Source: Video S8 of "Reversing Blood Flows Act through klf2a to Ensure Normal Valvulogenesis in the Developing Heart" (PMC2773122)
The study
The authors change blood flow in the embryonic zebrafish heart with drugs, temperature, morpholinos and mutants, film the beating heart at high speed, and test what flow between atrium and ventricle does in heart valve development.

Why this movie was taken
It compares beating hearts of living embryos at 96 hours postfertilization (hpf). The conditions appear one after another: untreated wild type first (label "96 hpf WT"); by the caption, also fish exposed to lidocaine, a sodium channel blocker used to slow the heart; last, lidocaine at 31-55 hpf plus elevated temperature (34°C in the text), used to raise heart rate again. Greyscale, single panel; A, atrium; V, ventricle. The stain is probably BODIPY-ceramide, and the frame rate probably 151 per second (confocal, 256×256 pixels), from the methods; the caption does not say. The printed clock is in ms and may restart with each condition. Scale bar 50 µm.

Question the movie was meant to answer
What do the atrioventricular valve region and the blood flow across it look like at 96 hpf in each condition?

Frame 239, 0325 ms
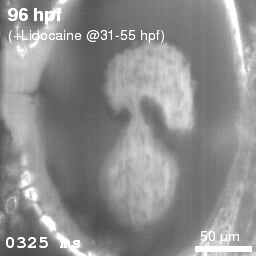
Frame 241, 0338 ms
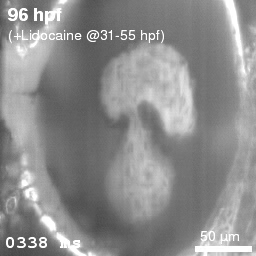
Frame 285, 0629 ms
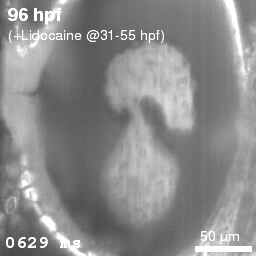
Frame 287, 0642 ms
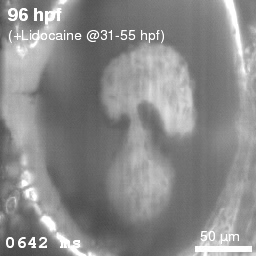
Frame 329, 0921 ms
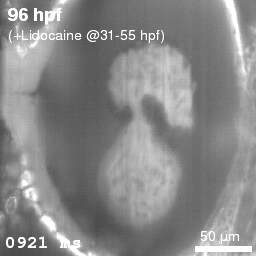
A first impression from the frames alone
Substantial passive ventricular filling occurs only in the heart with no visible leaflets. Seen: the first lidocaine-treated ventricle is already well expanded while its atrium is still large or swelling (frames 236, 285, 329). In the warmed heart the ventricle is still a small ragged remnant with a full atrium just before the kick (707, 759, 864), then fills with the squeeze (773). The notes report little pre-kick filling in wild type too. The warmed comparison is new and weakens the idea that any treated heart fills early. Inference: a canal without mobile leaflets may be a low-resistance conduit that lets venous pressure fill the ventricle early. Higher venous pressure, stronger recoil or a different plane could also explain it.

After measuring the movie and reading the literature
Early ventricle filling is probably a focal-plane effect
In one valve-defective zebrafish heart the ventricle seems to fill before the atrium squeezes, but most of that gain coincides with a surge of the atrium that probably is the squeeze starting outside the filmed slice, and whether the small remainder is real filling cannot be told from one slice.

The decisive test cannot be run: the venous end of the first lidocaine atrium is never in the slice, so when its contraction begins is not known.

What is seen. In one lidocaine-treated heart, 4 of 4 beats, the ventricle has regained 59-71% of its area excursion when the visible atrium is largest. In one warmed heart the figure is 2-7%, or 9-21% for the canal-side part. The contrast is real.

What it does not show is filling before the squeeze. In all four beats the atrium grows slowly and then surges, and most ventricular gain before the atrial peak belongs to the surge. At its onset the ventricle has regained about a quarter or less, all in a left lobe that had been blurred; the right half barely changes. The canal has no open lumen in the slice until about the surge in the two beats listed. Dye summed over both chambers rises by half, so blood or tissue is entering the slice. I infer a squeeze that starts out of view: in the second lidocaine heart the canal-side atrium brightens as the venous side empties, and at 75 hpf the canal side grows for about 40 ms after the venous end begins to shrink.

What goes against me. Measuring only strips near the canal raises the score to at most 0.42 in the warmed heart and 0.22 at 75 hpf, not 0.6. And the 36 hpf wild-type heart, a tube without leaflets, regains 20-71% by its atrial peak, depending on thresholds, in focus and through an open canal. Real early filling is therefore possible without leaflets. I put geometry at about 60%.

Does leaflet loss explain it? Early gain appears in 2 of 3 scorable hearts without leaflets and 0 of 2 with leaflets present or beginning. The exception, 75 hpf at 4%, shows that missing leaflets are not sufficient; whether they are necessary is untested. Stage, canal width and plane differ between all five. Wild type at 96 hpf and the second lidocaine heart cannot be scored, so "only" rests on one heart against one.

The source paper names E and A waves and draws flow-direction bars, but I found no filling fraction in its text or in Figs 1, 3, 5, S1, S6, S7. Of the papers opened, PMC3751826 is nearest outside it. What remains is a possible early component of up to a quarter in one heart. Volume imaging including the venous end would decide.

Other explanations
1. Low-resistance conduit because leaflets are missing (about 12%). FOR: early gain in 2 of 3 scorable hearts without leaflets (first lidocaine, 36 hpf wild type) and 0 of 2 with leaflets present or beginning (warmed, 84 hpf). AGAINST: 75 hpf lacks leaflets and shows none; no in-plane lumen during the slow phase; 5 hearts of different age and plane. 36 hpf is a wide-canal tube, so canal width or stage fits as well as leaflets.
2. Regurgitant volume load or recoil giving a larger early filling wave (about 15%). FOR: atrium grows through ventricular contraction; 36 hpf has a long retrograde phase and early gain. AGAINST: 75 hpf has a long retrograde phase without early gain; no pressure or velocity.
3. Whole-heart swing through the plane causes both slow gain and surge, no hidden squeeze needed (about 13%). FOR: summed intensity rises 50%, right lobe dims as left appears. AGAINST: the canal opens at the same time.
4. Threshold or bleaching artefact: rejected; the score holds over thresholds and intensity.

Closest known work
Nearest: PMC2773122 (source, opened): same movie, E and A waves named, forward-flow bars; no filling split by leaflet status.
PMC3751826 (opened at passages): flow model of the zebrafish heart, 20-120 hpf; same: canal flow driven by atrial contraction, peristaltic start at early stages; differs: no treated leafletless heart, no passive fraction in the passages read.
PMC6831700 (opened at passages): valve-cell ablation raises retrograde flow 4.91-fold, like 72 hpf; differs: no filling timing in passages read.
PMC11346936 (opened at passages): medaka canal pressure drop through filling, retrograde flow without valves; differs: no split by leaflets.
PMC5278526, PMC6527763 (not opened): adult zebrafish echocardiography/Doppler.
Left as new: only an untested possibility that one leafletless 96 hpf heart keeps an early filling component of up to about a quarter.

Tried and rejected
Fixed grey thresholds gave a bleaching baseline; replaced by corrected thresholds and summed intensity. Canal kymograph at fixed columns was dominated by tissue motion; replaced by neck width. My first claim, that a leafletless wild type does not fill early, was too broad: true at 75 hpf, false at 36 hpf. Strip tests meant to reproduce 0.6 by geometry reached only 0.42. WT atrial boxes and the second lidocaine ventricle gave no usable onset. Every second S8 frame was kept, so timing is good to about 13 ms. Other movies (48 hpf flow, cell shape) were not opened.

